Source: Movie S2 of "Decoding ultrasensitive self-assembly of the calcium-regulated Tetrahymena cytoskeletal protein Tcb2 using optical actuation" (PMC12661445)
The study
The authors use patterned UV light (390 nm, digital mirror device) to release calcium from the photocaged chelator DMNP-EDTA in solutions of purified recombinant Tcb2, a protein already known to self-assemble when calcium is added. They film how the protein responds to different calcium inputs. There are no cells in the sample.

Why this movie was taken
It compares identical Tcb2 solutions given different light pulses. Two brightfield panels sit side by side on a slide: left, small ROI (25 µm diameter) with a long pulse (10 s); right, large ROI (200 µm) with a short pulse (1 s). Red circles mark the ROIs. There is no fluorescent marker. The standard assay mix is about 250 µM Tcb2, 500 µM caged calcium and 100 µM EGTA, imaged with a 40× objective; light intensity and frame interval are not stated for this movie. Each panel has a clock in seconds, reading 0 sec in both the first and last frames supplied. Scale bars 100 µm. Slide text is not data.

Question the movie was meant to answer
How does the Tcb2 solution respond, in space and over time, to each combination of illuminated area and pulse duration?

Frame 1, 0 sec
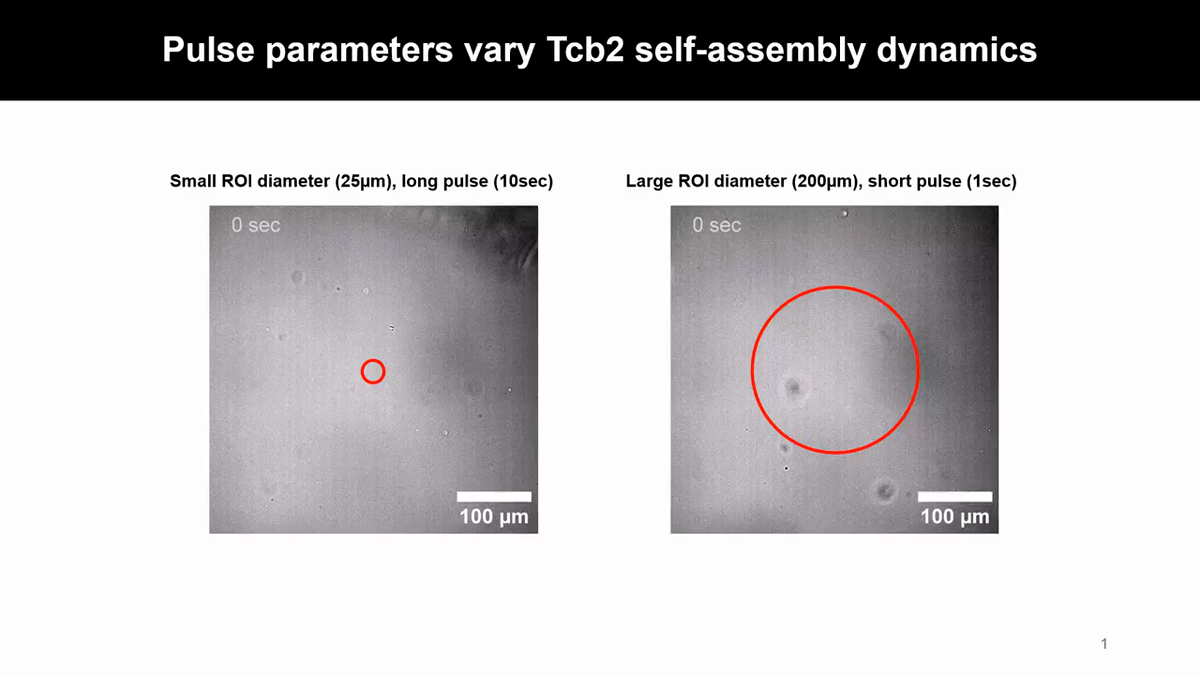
Tcb2 is at rest in both samples, probably as soluble protein, because its calcium trigger is still locked away. Tcb2 is a calcium-binding protein of the Tetrahymena cortical cytoskeleton. From other work, its EF-hand domains bind calcium and change shape, and added calcium makes the purified protein self-assemble. Here DMNP-EDTA holds calcium tightly until UV light cleaves it, while EGTA should mop up stray or early-released ions and so set a threshold. With no cells, membranes, pumps or motors, any response must come from calcium release, diffusion, buffering and Tcb2 itself.

The experiment varies how calcium is delivered. If intensity is equal, the long pulse gives each point in the small spot ten times the light dose, but the short pulse covers 64 times the area, for about 6.4 times the total light. A small source also loses calcium to its surroundings quickly, while fresh caged calcium and Tcb2 can diffuse in.

At 0 sec neither outlined region differs in texture from the solution around it, and no network or boundary follows either outline. The scattered specks and blurred rings lie inside and outside the targets, so they are probably debris. Brightfield would miss small oligomers, so only visible assembly is ruled out.

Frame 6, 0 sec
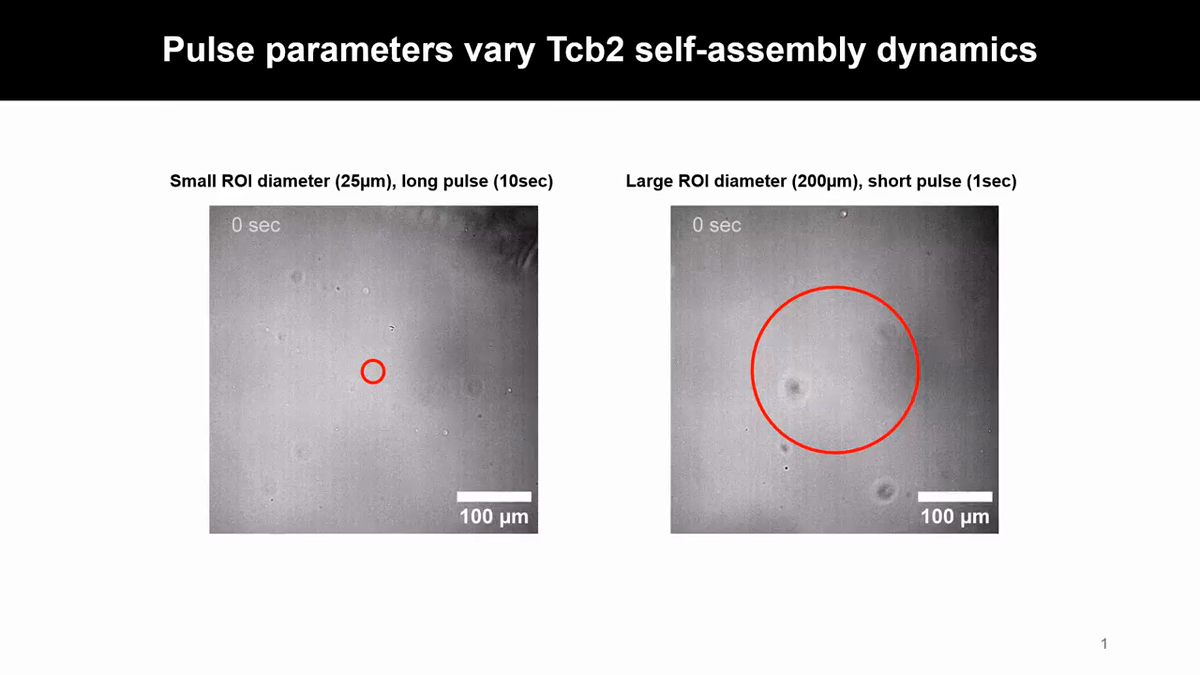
Tcb2 has not visibly assembled in either sample: the solution inside both targets still matches its surroundings, with no network, boundary or spreading front. The protein is probably still soluble, with calcium held by DMNP-EDTA.

Because both clocks still read 0 sec, this stillness is best read as the starting state. It is not evidence that either pulse failed or that assembly has a lag, and nothing shows whether UV light has been delivered yet. If some calcium had already been released, EGTA could be buffering it, or Tcb2 could be forming oligomers too small for brightfield to show; these frames cannot separate those cases from no release at all.

The larger specks around and within the wide target keep their positions, so there is no sign of bulk flow or of a network pulling on them. The comparison between a small, sustained calcium source and a broad, brief one therefore remains open.

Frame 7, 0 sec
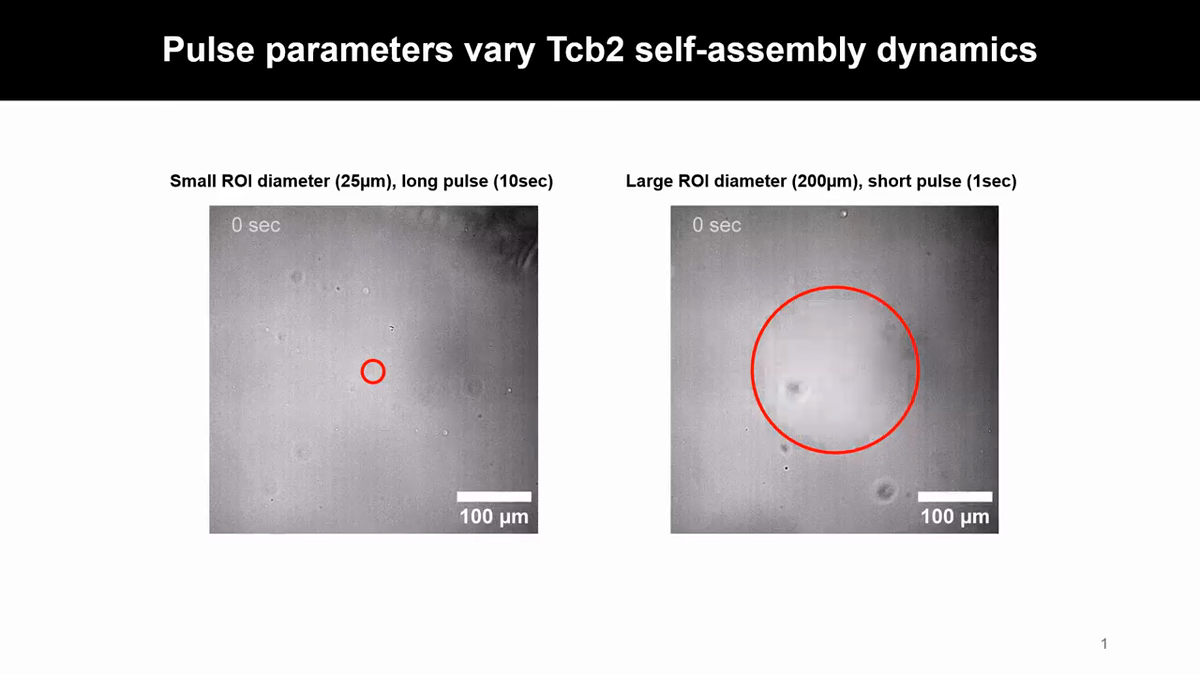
Calcium is probably now being released across the wide target. The solution there brightens as a smooth disc filling most of the outline while the clock still reads 0 sec, which fits the UV pulse itself reaching the camera, directly or as light-excited glow, rather than Tcb2 assembly. A protein network should add grain, fibres or a refractive edge, and none is visible; the debris inside the disc stays in place.

If this is the pulse, UV is cleaving DMNP-EDTA throughout the disc almost at once. The freed calcium should be shared between EGTA, remaining intact cage and Tcb2's EF-hands, so Tcb2 may be starting to bind calcium and change shape, which brightfield cannot show. Early, fine assembly is less likely but not excluded until the brightness either fades or persists as texture.

The small target brightens too, by only a few per cent, while the solution around it does not. Its pulse has probably begun at the same moment, with a much fainter glow from the smaller lit area.

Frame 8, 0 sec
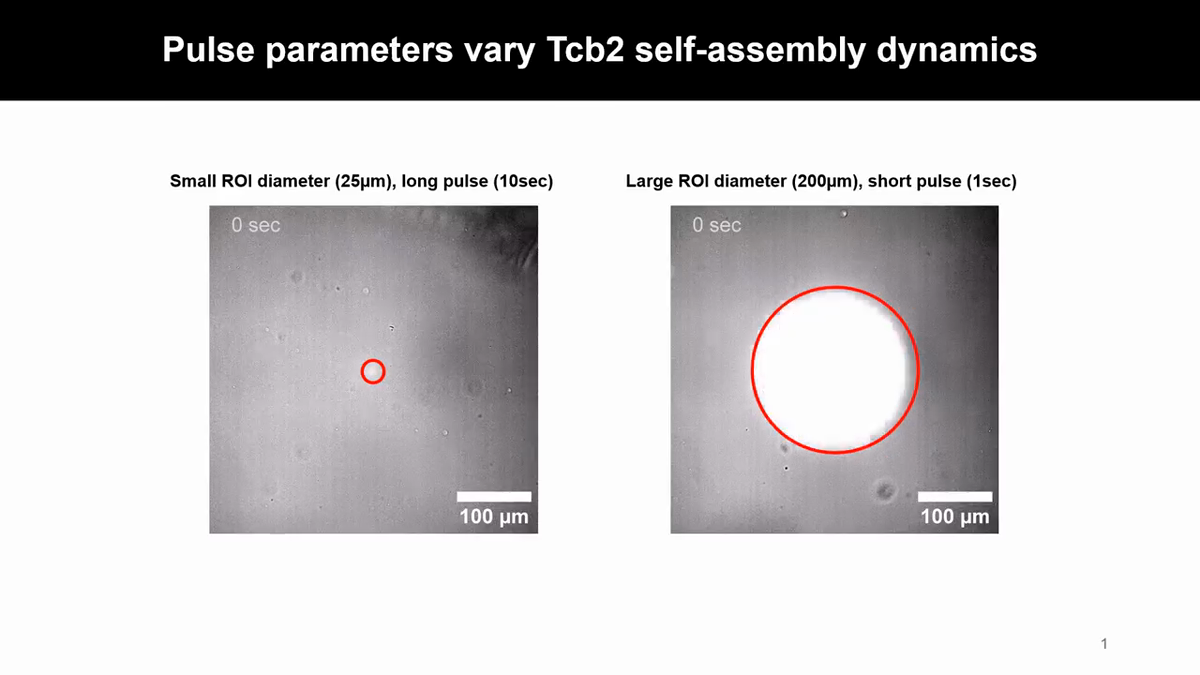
UV light is now almost certainly reaching the wide target and freeing calcium throughout it. The solution there has gone from a faint glow to complete saturation, with a sharp edge close to the outline, while the clock still reads 0 sec. This supports the earlier reading that the glow was pulse light: assembling protein would not be expected to turn uniformly white, or to hide the debris inside.

Tcb2 within the disc is probably loading its EF-hands as calcium outruns EGTA, but the glare hides any assembly. Just outside, the solution keeps its texture and no protein front has crossed the edge. Calcium should diffuse only some tens of micrometres in a second, less when buffered, so most of the disc's interior should keep what is released there.

The small target is now plainly brighter inside its outline than the unchanged solution around it, so its long pulse is on as well and the two samples start together. Its glow is still far from saturation, and no grain marks Tcb2 assembling there yet.

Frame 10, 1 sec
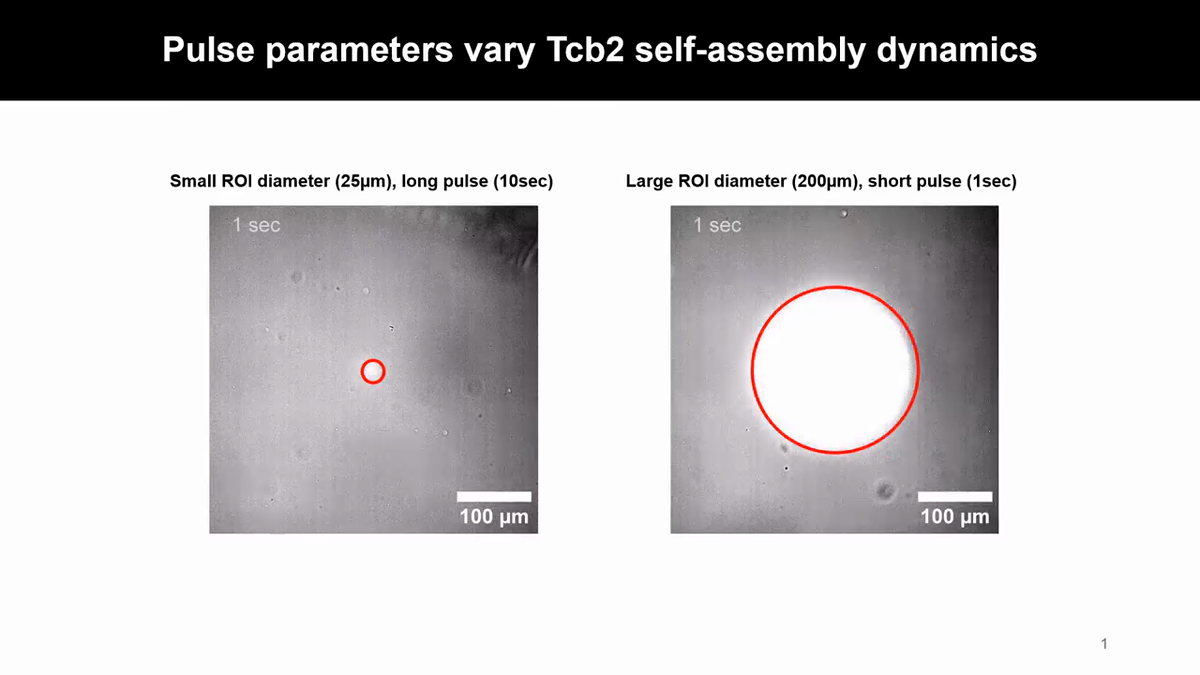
UV is still releasing calcium across the wide target, so Tcb2 there is probably still being loaded with the ion as the clock reaches 1 sec. The saturated area, which had fallen short of the outline along one side, now fills it almost completely. That last margin more likely reflects dimmer light at the pattern's edge rising past the camera's limit than a protein front. A faint, smooth halo just outside is best explained by scattered light. Calcium could have leaked a short way out by now, but no grain or refractive boundary marks Tcb2 assembling there.

The small target has brightened further and is approaching saturation, so its long pulse continues, with calcium presumably being freed inside the outline. No network extends beyond it. If the labelled durations hold, the wide target's release should stop about now while the small one's continues. Whether Tcb2 has assembled under the glare can be judged only once it clears.

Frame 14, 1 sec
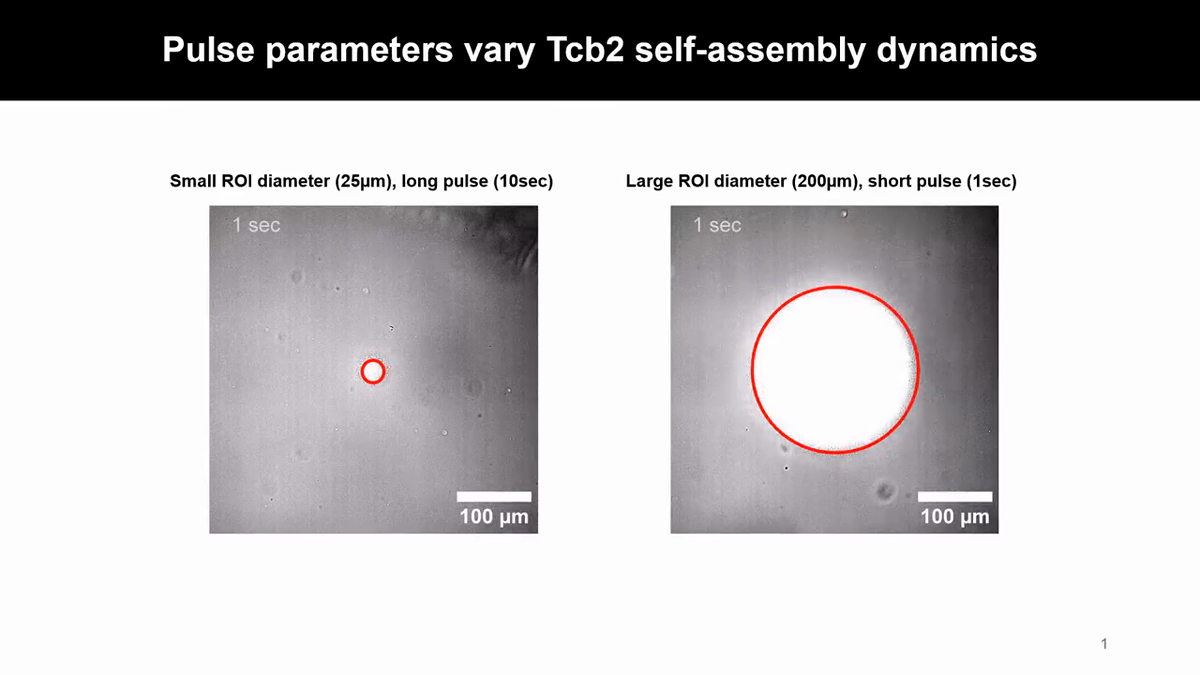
Tcb2 has probably begun to assemble into visible material in both samples. In the wide target, a fine, dark-and-bright grain has emerged just inside the outline, first along one side and then around toward the adjacent lower rim, where the glow had been smooth. Grain is what light-scattering protein clusters or a young network should add, and neither pulse light nor soluble Tcb2 explains it well. Camera noise or compression at the saturation limit remains possible, so the texture needs to persist once the glare clears.

The rim is where the light is dim enough to see through, so this does not show that assembly starts at the edge; Tcb2 in the interior may be assembling unseen. If the reading is right, calcium has passed what EGTA can buffer and Tcb2 responds within about a second.

The small target is almost uniformly white, and a faint, incomplete fringe of grain has appeared just outside its outline, where there is no glare to confuse it. Calcium leaking from the spot has probably carried the nearest Tcb2 past its assembly threshold, at much the same moment as in the wide disc.

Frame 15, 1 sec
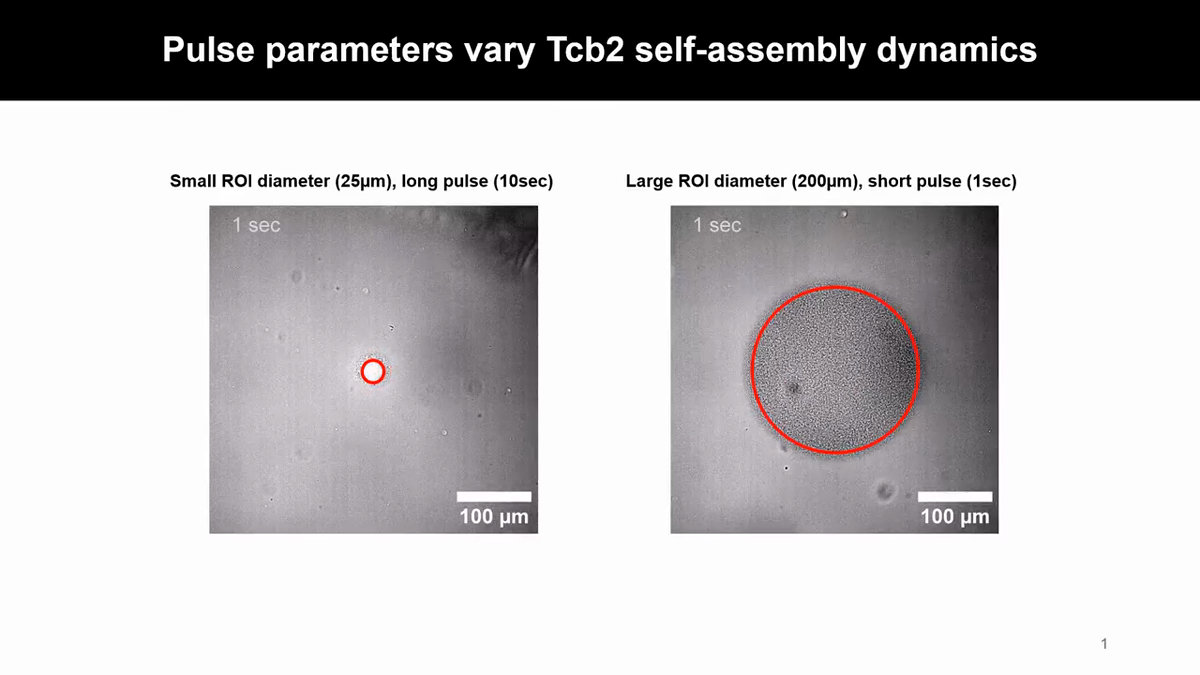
Tcb2 has assembled throughout the wide target within about a second of calcium release. The pulse glare has cleared, as expected when a 1 s exposure ends, and the solution beneath is filled with fine, dark-and-bright grain, darker than its surroundings because the new material scatters transmitted light. This supports reading the earlier rim grain as protein and shows that the interior was assembling unseen. Such even texture suggests many assembly sites starting almost together wherever calcium outran EGTA, rather than growth inward from the edge, though the glare hid the actual order.

The grain also extends roughly ten micrometres past the outline. Calcium diffusing outward probably triggered Tcb2 there, although stray UV or drifting assemblies could contribute. Individual fibres are not resolved, and nothing yet shows contraction.

The small target remains saturated, consistent with continuing release, and the grain around it has strengthened into a nearly complete ring about ten micrometres wide. Tcb2 therefore crosses its threshold around both sources at about the same time and over about the same distance.

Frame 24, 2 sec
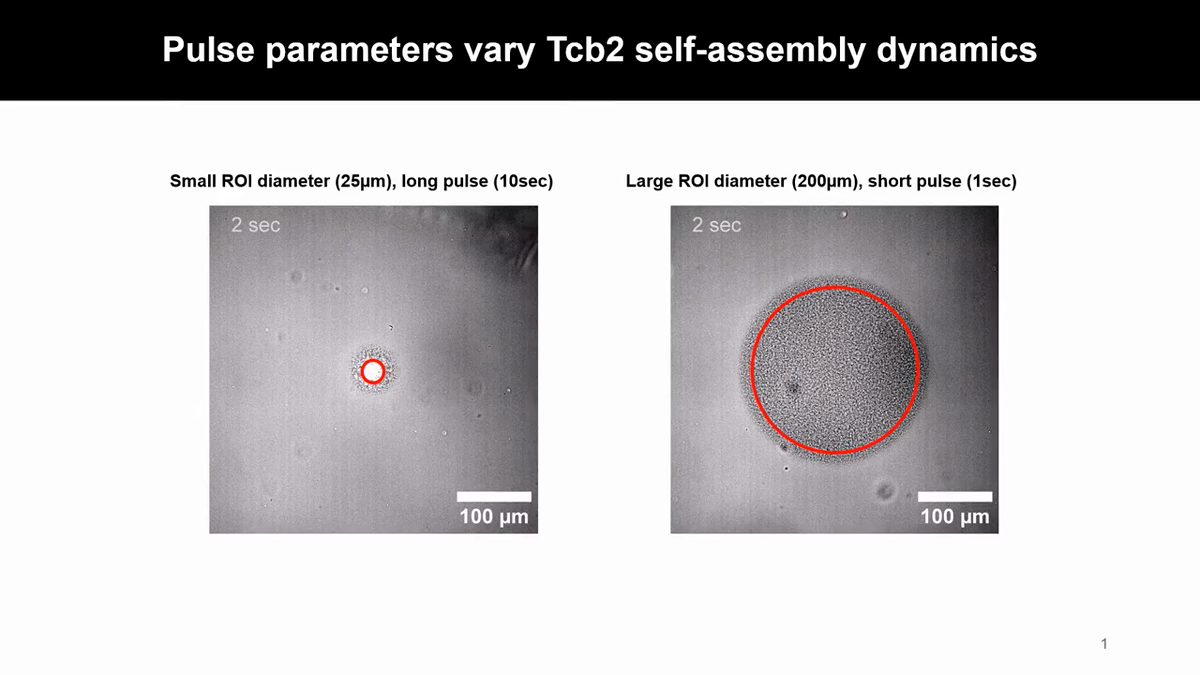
Tcb2 assembly is now spreading beyond both light patterns, most likely as freed calcium diffuses outward and pushes fresh protein past its assembly threshold. Around the wide target, the grainy rim has widened on all sides to roughly 15 µm although the pulse glare has gone. Continued advance in the dark makes stray UV a weaker explanation for that rim; the illuminated disc probably acts as a calcium reservoir, with calcium still moving among EGTA, intact cage and Tcb2.

The small target keeps pace: its thin ring of grain now reaches about 15 µm outward from the still-saturated spot. Similar reach suggests similar local transport, but assembly there already covers several times the lit area, against only about a quarter more for the wide disc. Ongoing release should sustain this growth.

Within the wide disc, the grain looks slightly coarser and has gained contrast, perhaps as clusters grow or join. Embedded debris stays put, so the network there is not visibly contracting.

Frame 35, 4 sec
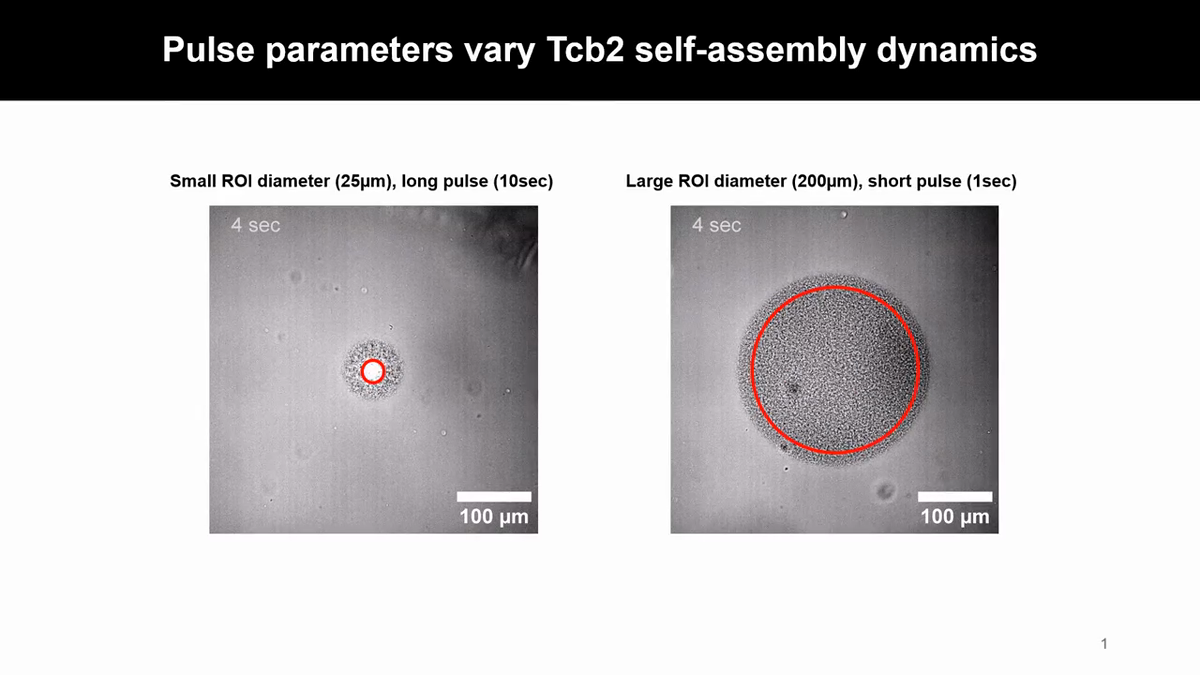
Calcium supply now separates the two responses: Tcb2 assembly keeps advancing around the small target but is slowing around the wide one. The small assembly has grown from roughly 60 to 80 µm across, its edge moving out about 10 µm on all sides, while the wide rim gained only about 5 µm. The small spot is still saturated, so UV is probably still cleaving cage there and replacing calcium that spreads into a widening area. The wide disc, dark since about 1 s, has only its stored calcium; as the gradient at its edge flattens and EGTA, intact cage and fresh Tcb2 bind the ions, fewer sites should cross threshold.

In the small ring, the grain is becoming coarser and more contrasted nearest the spot, consistent with older, calcium-rich material growing or bundling. Wide-disc grain coarsens only subtly and does not shift. Free specks around the small assembly drift slowly, by a micrometre or two since the start and all the same way, rather than outward from the source. The edge therefore most likely advances by new assembly rather than being carried by outward flow.

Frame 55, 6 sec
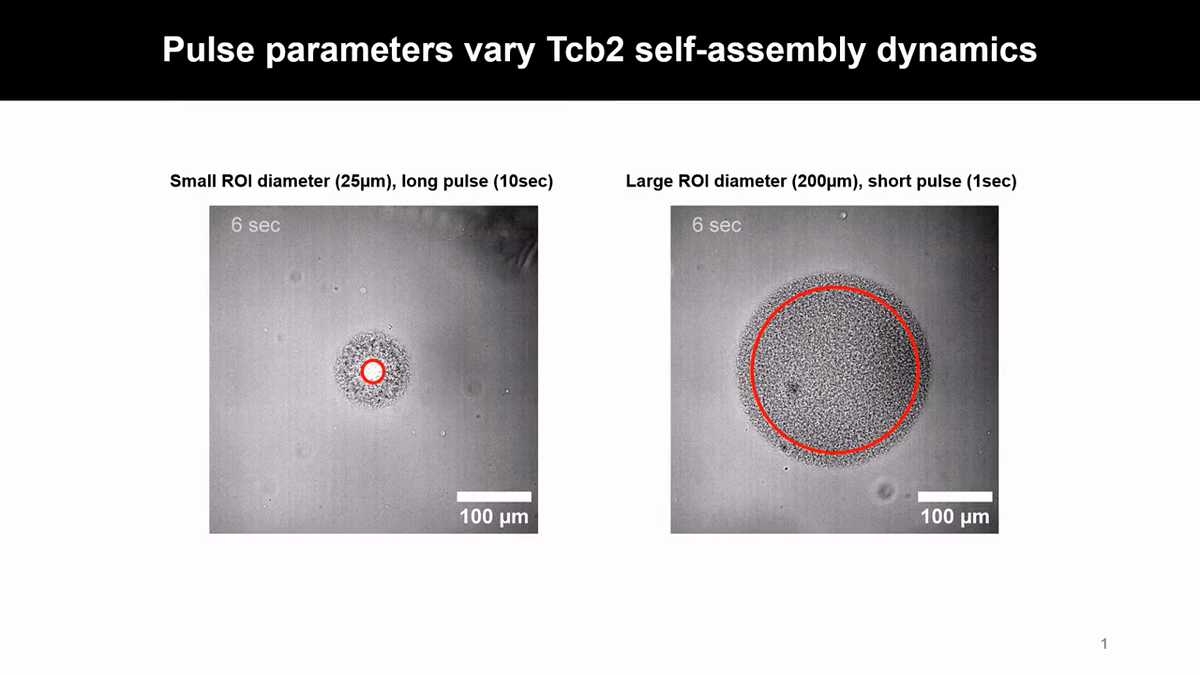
Sustained calcium release keeps the Tcb2 front moving around the small target, while the wide assembly has nearly stopped expanding. The small assembly has grown steadily and almost evenly on all sides, from about 80 to 105 µm across, adding roughly 70% to its area. Its still-saturated centre indicates that UV continues to cleave cage there, probably replenished by unphotolysed cage diffusing in. Since 2 s the growth roughly fits spread by diffusion, although these few rough sizes cannot exclude a constant front speed.

Behind that front the new network also appears to contract. Its clumps creep toward the source from all sides, at only about 0.2–0.3 µm/s, while the edge moves outward more than ten times faster. Contraction of fresh Tcb2 just inside a growing edge is known under sustained uncaging and is attributed to calcium-bound Tcb2 shortening (PMC13035854). The wide interior shows no such convergence, perhaps because its material was triggered everywhere at once and pulls evenly.

The wide rim gained only about 2–3 µm, supporting the idea that its finite calcium pulse is being diluted and buffered below threshold at the edge. Around the small spot, coarse, contrasted clumps now occupy much of the ring, with finer grain at the front, consistent with older material growing or bundling behind new assembly.

